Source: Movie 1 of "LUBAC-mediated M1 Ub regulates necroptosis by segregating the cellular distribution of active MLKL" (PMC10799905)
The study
The authors ask what LUBAC, the enzyme complex that makes M1-linked (linear) ubiquitin chains, does in necroptosis, a form of programmed cell death. They work mainly in cell lines, and also in primary human pancreatic organoids grown from the pancreatic duct of one donor.

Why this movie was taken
It is part of the organoid experiments. Organoids, grown for 3-5 days in matrix droplets, are spheres of a single cell layer around a liquid-filled lumen. Three panels, left to right: UT, untreated; BE, BV6 (Smac mimetic, 1 µM) plus Emricasan (pan-caspase inhibitor, 10 µM), a combination meant to induce necroptosis; BE+Hoi, the same after pre-treatment with HOIPIN-8 (30 µM), an inhibitor of the catalytic LUBAC subunit HOIP. Brightfield time-lapse, no fluorescent marker; z-stacks of eleven slices were taken every 30 min. The legend gives 23.5 h in total; the last usable frame here reads 17.5 h. Clock in hours at top left; scale bars 250 µm.

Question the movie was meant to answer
How do organoid shape, size and lumen change over time in each condition, and does the LUBAC inhibitor alter the response to BE?

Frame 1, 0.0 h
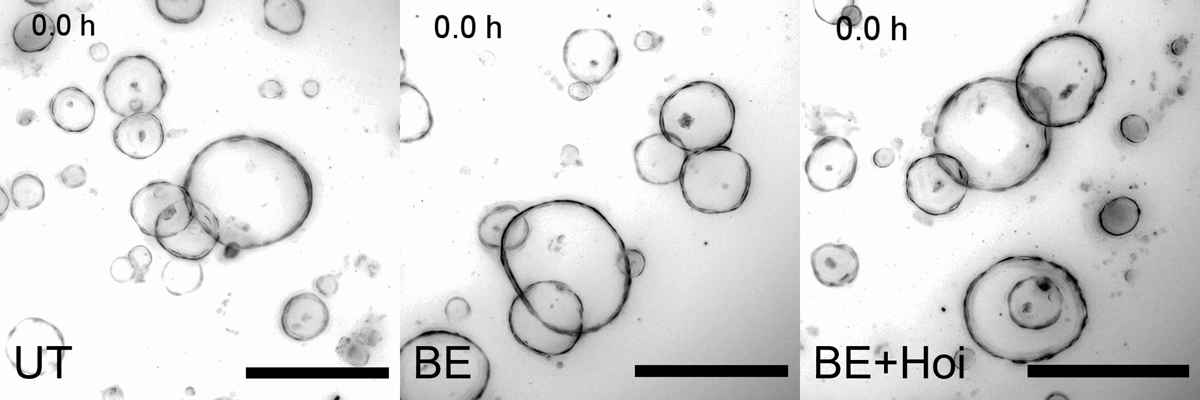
These organoids are small closed cysts of human pancreatic duct epithelium, each a single cell layer sealed around fluid. In duct epithelia generally, cells pump ions such as chloride and bicarbonate into the lumen and water follows. Tight junctions hold that fluid in, so its pressure stretches the wall (human pancreatic organoids: PMC10307727); a round cyst therefore reports living, polarised cells and an unbroken barrier.

BE is designed to turn that epithelium toward necroptosis. BV6 removes cIAPs, which normally ubiquitinate and restrain RIPK1, and Emricasan blocks caspase-8, which would otherwise cleave RIPK1 and RIPK3. RIPK3 can then activate MLKL, which permeabilises the plasma membrane. HOIPIN-8 asks whether M1 chains made by HOIP help or hinder this. No TNF is listed, so any death-receptor input is probably autocrine.

At 0 h the epithelium is intact in all three conditions: cysts from tens of micrometres to over 200 µm across have thin, smoothly curved walls, with slightly thicker stretches probably marking cell bodies. Most lumens are clear, some holding dark clumps, likely shed dead cells from normal turnover. A few small BE+Hoi cysts have darker interiors, but so does one sealed untreated cyst, so darkness alone is neither a drug effect nor a sign of death. Overlapping or nested outlines probably reflect cysts at different depths. Starting sizes vary, so each organoid is best compared with itself.

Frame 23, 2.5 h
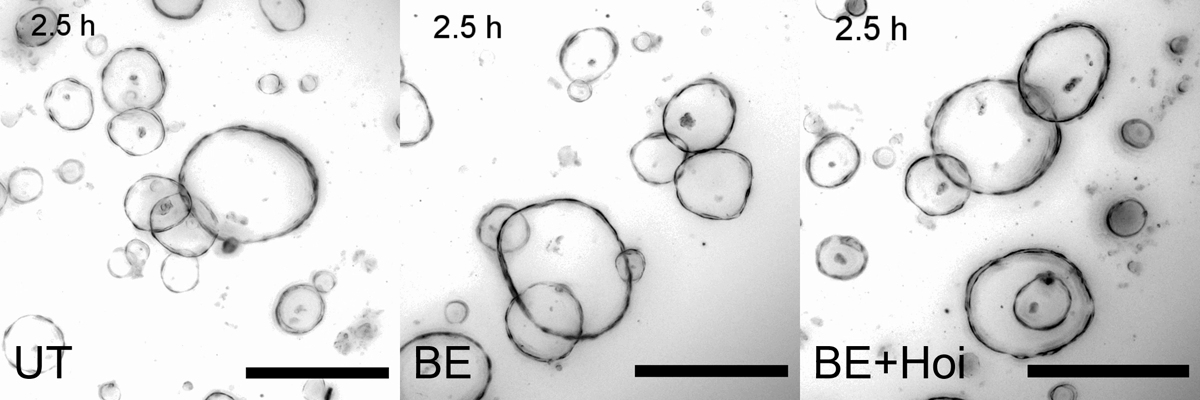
All three epithelia are still holding their luminal fluid, and the large cysts are slowly inflating rather than failing. The largest untreated, BE and BE+Hoi cysts each gain about 4-5% in mean diameter, so the early drug response has not yet touched filling. The untreated cyst widens by roughly a tenth at a steady pace. The large BE+Hoi cyst widens by a similar amount, mostly within the first hour and with almost no change in height, as a small inward buckle in its wall smooths out. That fits fluid tensing a slack stretch of the cell sheet. Secretion into a sealed lumen is the likely cause, though a change in the cyst's tilt or the matrix could contribute.

Other cysts become more oval or slightly angular in every condition, including untreated, so this is not a drug effect. The surrounding matrix probably yields unevenly or restrains them.

No BE cyst has collapsed and its walls remain thin and continuous. If RIPK1–RIPK3 signalling has begun, MLKL has not visibly breached the barrier. HOIPIN-8 has not clearly changed the outcome either: the darker small BE+Hoi cysts remain closed and dark.

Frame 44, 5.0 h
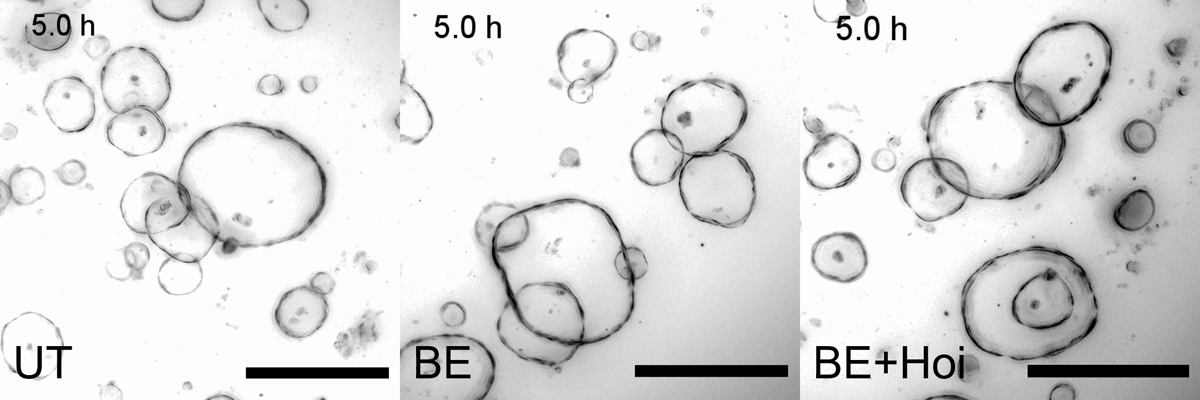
The duct epithelium is still alive and sealed in all three conditions, and the cysts keep slowly enlarging or reshaping without emptying. The large untreated cyst gains roughly another 7% in width, with slightly smaller gains in the large BE and BE+Hoi cysts, consistent with continued secretion, though tilt could contribute.

The large BE cyst becomes squarer, with one side flattening between blunt corners, and a smaller BE cyst becomes more oval. Their walls stay continuous, so uneven matrix resistance or local cell contractility is more likely than rupture. By 5 h, BE therefore shows no sign of MLKL breaching enough cells to release luminal fluid.

With HOIPIN-8, the wall of the large cyst throws a short inward fold at about 4 h, at a different place from the buckle that smoothed out earlier, and it has flattened by 4.5 h while the cyst keeps enlarging. The sheet is therefore flexible enough to pucker locally without losing fluid, perhaps where a cell divides, contracts or is shed. One dark small cyst turns from round to egg-shaped but remains closed. Since it was dark from the start, this is not yet evidence of a HOIP-dependent response.

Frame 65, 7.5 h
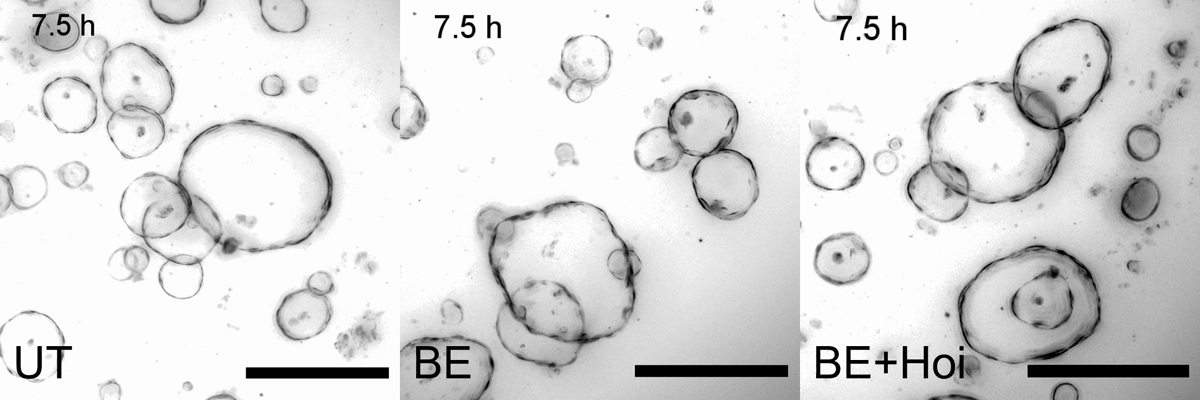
The BE epithelium is now starting to fail as a fluid-holding barrier, while untreated cysts keep their lumens. From about 6 h, the upper cyst of the BE cluster loses roughly a sixth of its diameter. If it is near-spherical, that is some 40% of its volume. Its two neighbours shrink by about an eighth, and a small cyst beside the large one contracts and darkens. Their walls become uneven, with dark, thickened patches and strands of wall hanging into the lumen, and the large BE cyst keeps most of its width but turns crumpled.

These first cysts deflate over an hour or more rather than bursting, so leakage probably begins where individual cells swell, round up or loosen their junctions. MLKL-driven membrane damage, expected with caspases blocked, fits this, but reduced secretion or cell contraction could also shrink a lumen, and brightfield cannot separate them.

The tracked untreated cysts all gain about 3-6% in diameter. The large BE+Hoi cysts stay open, but one has stopped growing and the others gain only about 2-4%, and a small attached cyst loses roughly 8% from about 6 h. One small BE+Hoi cyst becomes angular, but none collapses. This is the first hint that blocking HOIP delays the BE response without leaving filling entirely normal, though it rests on few cysts.

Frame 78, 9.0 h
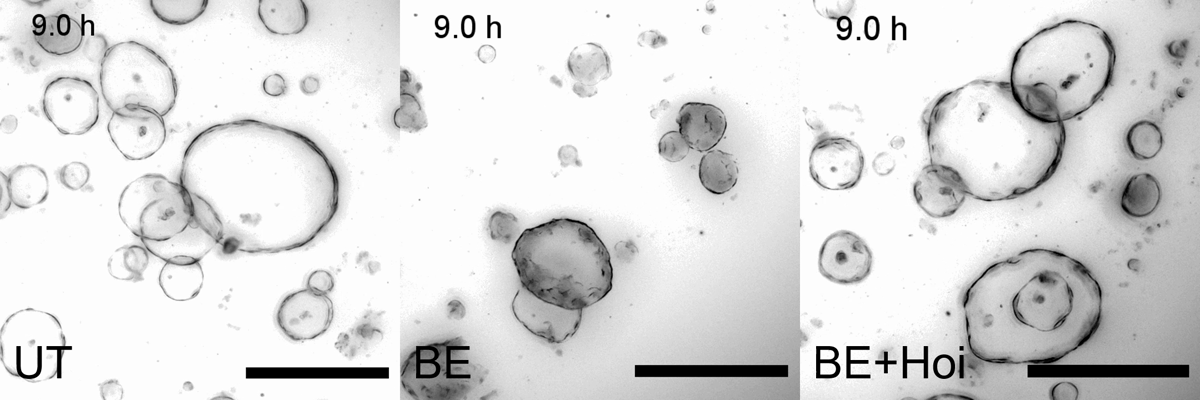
The BE epithelium is losing its barrier cyst by cyst, most of them collapsing inward within this interval. The large BE cyst loses about a third of its diameter in 1.5 h, some 70% of its volume if near-spherical, with the steepest drop, about a fifth of its diameter, in the first half hour. A loss that fast favours leakage through the wall over reduced secretion alone.

The sheet first thickens and folds inward, then the cyst rounds up as it darkens, so elastic recoil or residual contractility probably helps expel fluid. The darkening fits cells crowded into a smaller shell, plus dying cells scattering light. In the cluster, the upper cyst darkens before its lower neighbour, and the cyst beneath the large one has shrunk but is still clear at 9 h, so each cyst fails on its own schedule. MLKL permeabilisation remains the likely but unproven cause.

Untreated cysts stay open. The large BE+Hoi cysts also hold their lumens, strengthening the case for protection. One of them develops a shallow inward dent, and a small attached one shrinks by roughly 15% and darkens, so protection may be incomplete.

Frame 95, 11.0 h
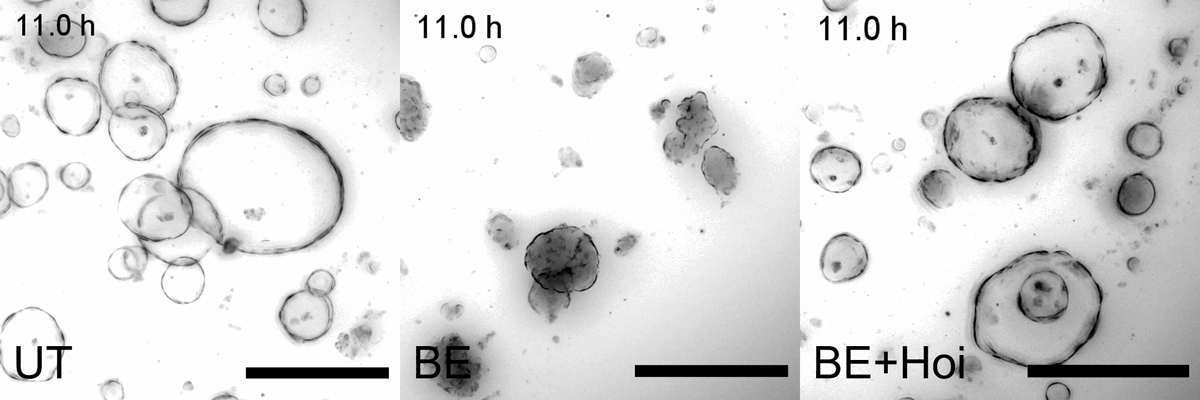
The BE epithelium is now disintegrating as tissue. The large cyst loses another quarter or so of its diameter and becomes a dark ball, and the clear cyst beneath it collapses and darkens within the first half hour. In the cluster, smooth shells become ragged, lobed masses, suggesting that cells are losing cohesion as well as the lumen losing fluid. Lytic death would produce this, but brightfield cannot show MLKL pores.

HOIPIN-8 now looks like delay or partial protection. One large BE+Hoi cyst barely changes until 10 h, then shrinks to about 70% of its 10 h diameter by 11 h, roughly a two-thirds volume loss if near-spherical. Its wall thickens and darkens in patches, as BE cysts did hours earlier, but stays smooth. Its small neighbour and the nested cyst shrink too, while the other large cysts stay open, though they have begun to lose a few percent. Death signalling that needs little HOIP activity, or incomplete inhibition, could explain this.

Untreated cysts keep their lumens, so culture conditions alone are an unlikely cause.

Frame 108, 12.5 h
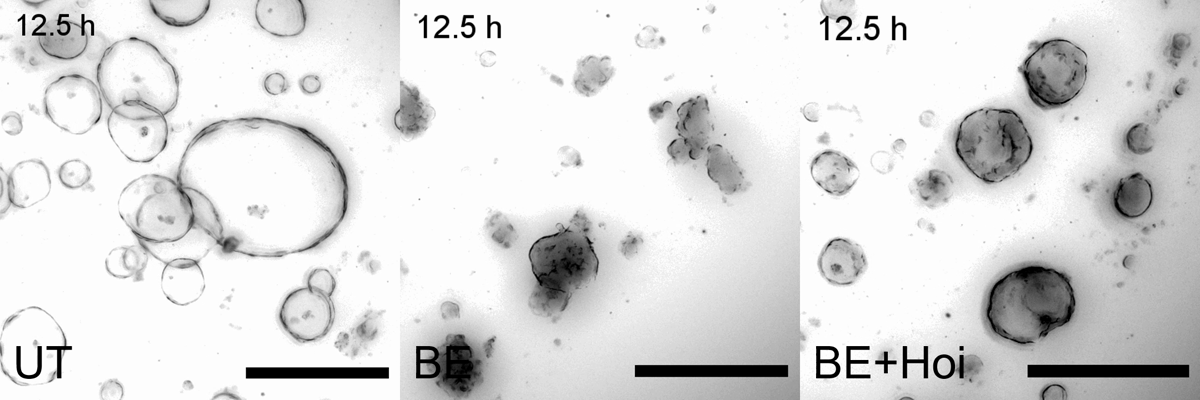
With HOIPIN-8, the duct epithelium is now losing its barrier too, so inhibiting HOIP looks more like delay than lasting protection. The two large BE+Hoi cysts that were open at 11 h each lose about a third of their diameter, roughly 70% of volume if near-spherical, and shrink faster toward the end. The cyst that failed first loses another fifth or so. Their walls darken and fold inward as fluid escapes. A small neighbour turns ragged, and another small round cyst loses about a fifth of its diameter and part of its outline between 12 and 12.5 h.

The largest BE cyst lost a similar fraction in 1.5 h, but about three and a half hours earlier. HOIP activity therefore probably affects when cells commit to death more than how fast the barrier fails afterwards, perhaps through autocrine TNF or signalling downstream of the necrosome. Necrosome assembly itself is a weaker candidate: in HT-29 cells, HOIP knockdown reduced linear chains on RIPK1 but left necrosome formation and TNF/BV6/zVAD-induced death intact (PMC4669837). Waning inhibition is another possibility. The large BE+Hoi shells remain cohesive, and some small cysts keep clear lumens despite slight shrinkage.

BE remnants become more ragged but shrink little, with little lumen left to lose. Untreated cysts stay open.

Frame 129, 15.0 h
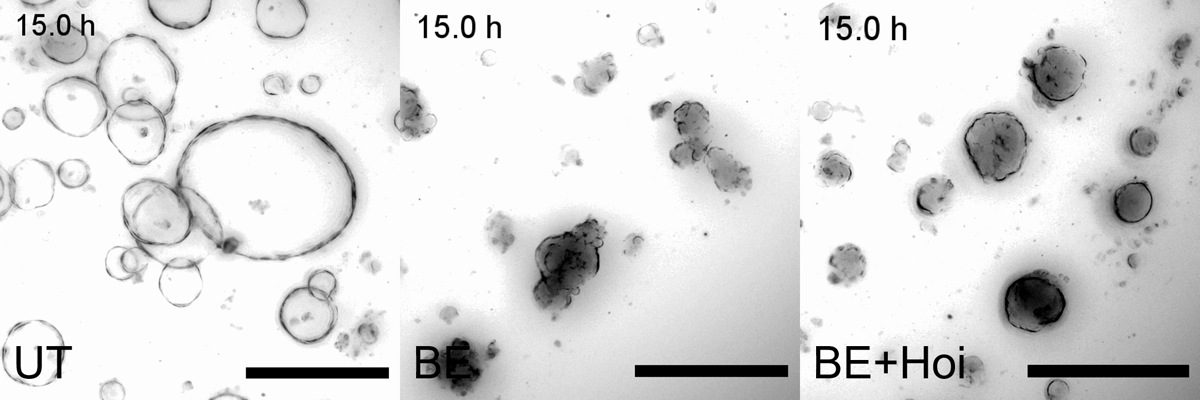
With HOIPIN-8, the epithelium is completing its collapse, so blocking HOIP has delayed barrier failure without preventing it in most cysts here. The largest BE+Hoi cyst loses about 30% of its diameter, some two-thirds of its volume if near-spherical. About half of that diameter loss comes in the first half hour, and shrinkage then slows, as expected when wall tension and luminal fluid run out. The infolded sheet condenses into dark patches, and small rounded bodies appear along the outer edge from about 14 h, probably blebs or detaching cells.

Two small BE+Hoi cysts that were still clear at 12.5 h also shrink and turn ragged, so their resistance was temporary. The larger shells remain more cohesive than BE remnants, perhaps only because they failed later.

In BE, lobed material spreads beyond the main remnant, fitting continued loss of cohesion. The large untreated cyst widens by about 5%, implying ongoing secretion. One small untreated cyst's outline blurs at 15 h without the cyst shrinking, which could simply be focus, so no untreated cyst is seen to fail.

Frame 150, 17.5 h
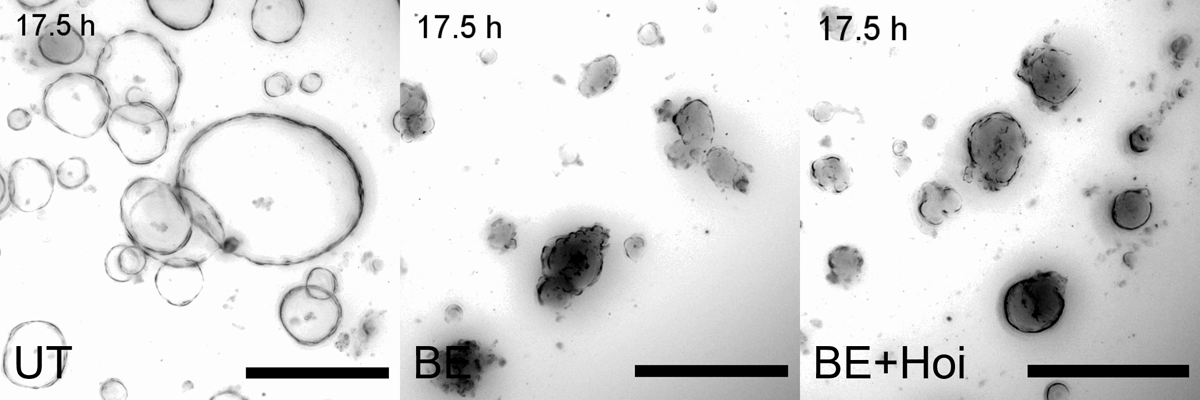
With HOIPIN-8, the epithelium has moved from losing fluid to losing cohesion. The central large BE+Hoi shell hardly shrinks, but from about 15.5-16 h its wall breaks up at the lower end. By 17.5 h, dark fragments and a small vesicle-like body protrude there, and the rest of the outline is broken into short segments. Cells are probably detaching as dying membranes and junctions give way. A small neighbour opens into clear lobes, and a small cyst whose outline had already broken at 12.5 h condenses and darkens further. This supports the idea that these shells looked more cohesive than BE remnants only because they failed later, although the largest still has a fairly smooth rim.

In BE, collapse is essentially finished in all the larger cysts. The main remnant becomes a denser, elongated mass, while the upper cluster remnant becomes oval and slightly larger, probably by passive loosening or matrix recoil rather than recovery. A couple of the smallest BE cysts, only some 30-40 µm across, still keep thin, round outlines, so death is not uniform even without HOIPIN-8.

The large untreated cyst widens by only a few percent, still sealed. Overall, HOIP inhibition appears to delay the BE response by hours, but brightfield alone cannot confirm necroptosis.

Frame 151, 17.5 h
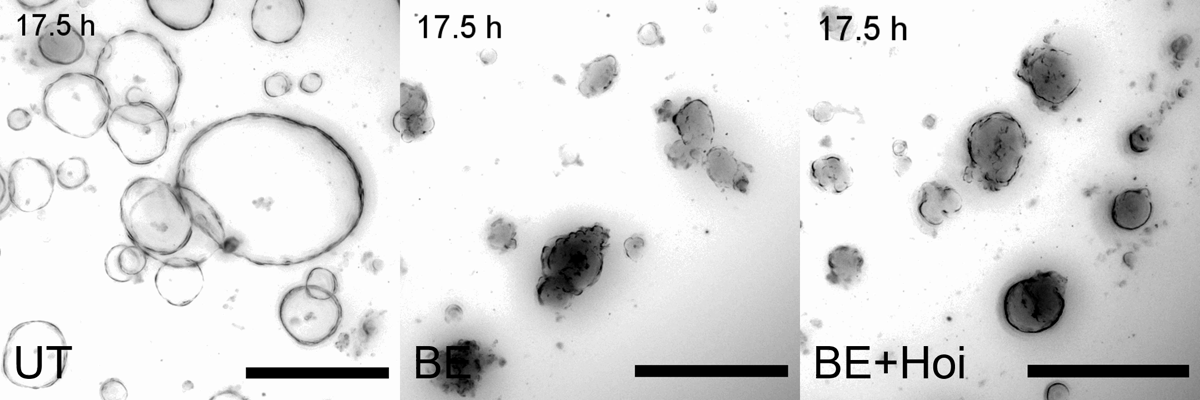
The epithelium shows no change here because no biological time has passed: the clock still reads 17.5 h, and every cyst, wall break and fragment is the same as before. This repeat is therefore not evidence that death has stopped or that the BE+Hoi shells have stabilised.

The last state seen remains sealed, fluid-filled cysts in untreated organoids, collapsed and ragged remnants in BE apart from a couple of very small round cysts, and darkened BE+Hoi shells at different stages of break-up, some still with fairly smooth rims. That supports a delay of barrier failure by HOIPIN-8 rather than lasting rescue, within one field per condition. Whether the smoother BE+Hoi shells would also have fragmented by 23.5 h cannot be judged. Assigning the deaths to necroptosis needs evidence beyond this movie, such as MLKL phosphorylation or rescue by a RIPK1 or MLKL inhibitor. The study's companion movie points that way: with Birinapant in place of BV6, cysts collapse, but cysts given the MLKL inhibitor NSA stay open to 17.5 h.

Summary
Each organoid is a single layer of duct cells sealed around fluid. Ion secretion, with water following, probably inflates the lumen, and tight junctions keep it closed, so size and roundness report on living cells and an intact barrier. Until about 5 h, the large cysts in all three conditions stayed sealed and gained roughly 10% in mean diameter.

Untreated cysts kept their lumens to 17.5 h, and the largest widened by nearly half. BE cysts began deflating at about 6 h. The largest collapsed mainly between 7.5 and 9 h, and by 11 h most were dark, folded or ragged remnants, although a couple of very small ones stayed round. With HOIPIN-8, large cysts stopped growing at about 6–8 h but held their lumens longer, then failed between about 10 and 15 h and partly fragmented by 17.5 h.

BV6 plus Emricasan should favour RIPK1–RIPK3–MLKL signalling, so membrane permeabilisation probably breached the wall. The sheet then folded inward as fluid escaped and its cells lost cohesion.

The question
The movie answers this partly. The changes in shape and lumen are clear: at 11 h untreated cysts are open, BE cysts have collapsed, and most large BE+Hoi cysts are still open. By 15 h the large BE+Hoi cysts have collapsed to roughly half their starting diameter, and 17.5 h shows wall break-up. Larger cysts fall to three-quarters of their peak diameter at about 8–9 h in BE and 11–12.5 h in BE+Hoi. HOIPIN-8 therefore goes with a delay of about three to four hours, not lasting rescue.

The evidence is one field per condition with few cysts of mixed size, no HOIPIN-8-alone control, and nothing usable after 17.5 h. Brightfield cannot identify necroptosis or show that HOIP inhibition causes the delay. The study's companion movie, with Birinapant in place of BV6, supports both readings: cysts collapse without an inhibitor, the MLKL inhibitor NSA keeps them open, and with HOIPIN-8 most large ones are still open at 17.5 h. In HT-29 cells, by contrast, HOIP knockdown did not alter TNF/BV6/zVAD-induced death (PMC4669837), so the need for HOIP probably depends on cell type or trigger.

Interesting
1. Cysts in the same well fail at different times, but each deflates fairly quickly once it starts (BE 6–11 h, BE+Hoi 10–15 h for the large ones). A few dying cells may be enough to breach a shared lumen. The asynchrony is clear; the mechanism is a guess. Imaging a membrane-impermeant DNA dye with a luminal dextran would show whether leakage precedes widespread death.

2. Large BE+Hoi cysts stop growing at about 6–8 h, around when BE cysts begin to fail, and then hold nearly constant or lose a few percent until 10–11 h, while untreated cysts go on enlarging. BE may therefore impair secretion or start a slow leak on schedule, with HOIPIN-8 delaying only the collapse. I am moderately sure of the plateau, since tilt and matrix also affect outline; the mechanism is a guess. Phospho-RIPK1 and phospho-MLKL time courses, with a CFTR inhibitor to reduce secretion and a HOIPIN-8-alone well, would test this.

3. One BE+Hoi cyst that was dark from the start keeps nearly its size to 17.5 h, with a mostly smooth rim that roughens and blebs along one side from about 12 h. An untreated cyst is equally dark throughout and stays sealed, so darkness does not itself mean death. The BE+Hoi cyst may have dense luminal contents that prop it up after its cells die, or be more resistant. Confidence is low, with one main example. Viability staining at 0 h and at the end, and sections for lumen and polarity markers, would separate these.

